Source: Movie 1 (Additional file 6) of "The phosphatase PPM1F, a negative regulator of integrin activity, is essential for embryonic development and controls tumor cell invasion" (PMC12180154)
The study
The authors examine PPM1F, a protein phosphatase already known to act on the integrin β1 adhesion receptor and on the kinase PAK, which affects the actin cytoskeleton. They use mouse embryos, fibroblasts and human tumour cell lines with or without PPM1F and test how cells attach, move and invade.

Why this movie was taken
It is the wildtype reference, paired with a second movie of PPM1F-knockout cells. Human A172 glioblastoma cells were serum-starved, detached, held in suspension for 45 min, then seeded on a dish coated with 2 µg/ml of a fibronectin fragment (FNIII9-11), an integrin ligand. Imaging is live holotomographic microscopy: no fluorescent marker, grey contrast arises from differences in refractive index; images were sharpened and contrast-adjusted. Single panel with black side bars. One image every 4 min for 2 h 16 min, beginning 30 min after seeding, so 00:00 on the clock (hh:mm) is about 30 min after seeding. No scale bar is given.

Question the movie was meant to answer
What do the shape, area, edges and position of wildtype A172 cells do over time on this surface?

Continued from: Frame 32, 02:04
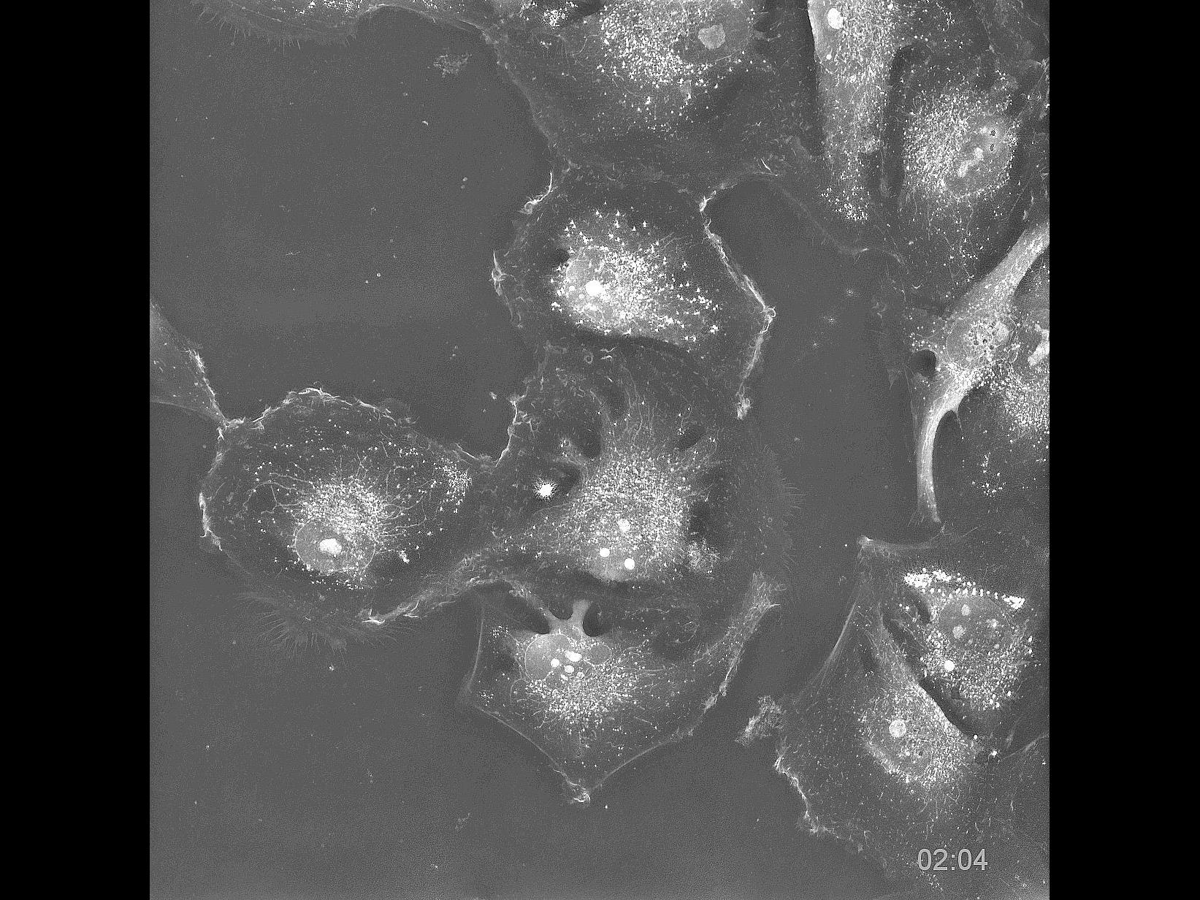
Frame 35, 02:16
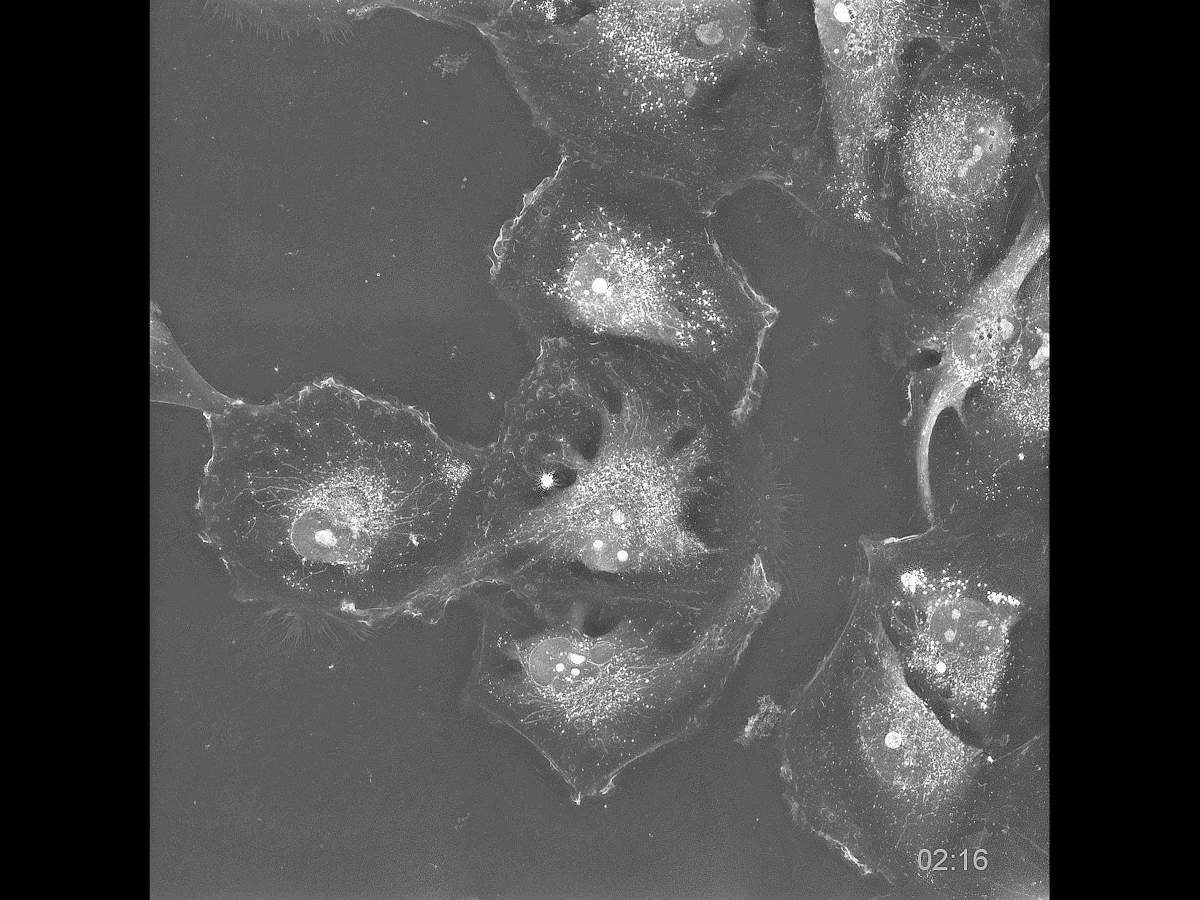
The A172 cells end the movie broadly spread and still switching ruffling between stretches of edge, but some cell bodies are moving. The lower-right cell's nucleus advances fastest, another 8% or so of the width of an isolated cell in 12 min toward its ruffled front, and the leftmost cell's nucleus shifts about half as far toward its ruffled upper margin. The left-border cell loses the ruffles that flared along its process, which becomes smooth and tapered while the contact persists. Contact inhibition is possible, but the tip had quietened before the cells met and free edges quieten too.

The upper isolated cell joins separate ruffled patches on its left flank into one active margin, yet its opposite nose barely advances. Where the larger central cell loses a ruffle from its upper-left edge, small ring-like profiles become more numerous in the adjacent lamella, probably macropinosomes or circular dorsal folds.

The left bridge above the lower central cell's nucleus thins into the surrounding lamella, consistent with further flattening. The crescent cell's round pocket flattens into an oval as a new ruffled strand rises below it, favouring a gap between thicker strands over a vacuole. In this wildtype field, edge remodelling remains more conspicuous than net migration.

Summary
After settling on the integrin ligand, A172 cells typically spread by actin-driven protrusion on new adhesions, and myosin tension then reshapes them; none of these molecules is labelled here. At 00:00 (about 30 min after seeding) the cells are mostly thick-centred discs ruffling around nearly the whole rim. By 00:24 they are larger and thinner, with bays, a D-shape and a crescent breaking the symmetry. By 01:04 most saturated centres resolve into nuclei and granules, and outlines become cornered with straight or concave edges. From 01:24 ruffling shifts between edge segments, cell contacts broaden, and fine spikes, probably retraction fibres, mark quiet margins.

Cell bodies also move, in different directions. Relative to fixed specks on the substrate, the leftmost cell's nucleus shifts steadily by about a third of the initial cell diameter between 00:24 and 02:16, following its ruffled upper margin. The lower central cell's nucleus moves nearly as far the opposite way, toward its ruffled lower tip. The lower-right nucleus stays almost still until about 01:36 and then moves roughly a fifth of a diameter toward its ruffled front. The upper isolated cell drifts less, toward the upper group.

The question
Wildtype cells enlarge mainly early: the cell-covered part of the field grows by roughly 45% until about 01:04 to 01:12 and then levels off. They change from discs to polygonal, tapered or spindle forms (00:00, 00:24, 01:04). Their edges go from ruffling all round to local, reversible protrusion beside smooth, concave or spiky margins (01:04, 01:44, 02:16). Three nuclei shift by a fifth to a third of a cell diameter, and the left-border cell extends a process to its neighbour. The movie answers the shape and edge parts clearly for this field. Area and position are answered only partly: there is no scale bar, faint lamellae blur outlines, several cells are cut off by the border, and contacts constrain movement. In the companion knockout movie, most of a handful of cells keep thick, saturated centres and ruffled rims at 02:16, much as wildtype cells look at 00:00, although their footprints slowly grow. This fits impaired spreading without loss of ruffling, but one field each cannot measure what PPM1F contributes.

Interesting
Organelle asymmetry: in the leftmost cell, granules and threads, probably including mitochondria, lie mostly between nucleus and ruffled margin from 00:24; in the lower central cell they face the ruffled tip by 01:44. Both nuclei move toward that side, so internal polarity may outlast fluctuating edges. The lower-right cell is an exception, with granules beside and behind a nucleus that moves forward. Confidence is moderate; label centrosome, Golgi and mitochondria, and test whether their axis predicts displacement.

Vacuole turnover: dark, round compartments are common at 00:00, and the upper cell's swells by 01:04 and is gone by 01:44. From 01:20 small vesicles also arise behind that cell's ruffled nose and move inward, as macropinosomes do. In other cells macropinosomes take up integrins (PMC8236918), so they could move adhesion receptors here. The inward movement is clear, the cargo speculative; follow fluorescent dextran and tagged integrin β1, with and without macropinocytosis inhibitors.

Contact response: the left-border process is ruffled at 01:44 and smooth at 02:16, having touched the leftmost cell at about 02:00. Its tip had largely quietened by 01:56, before contact, and ruffles flared on its flank at 02:04, so contact inhibition is only weakly suggested. Score many collisions against free edges in both genotypes, with a Rac sensor.

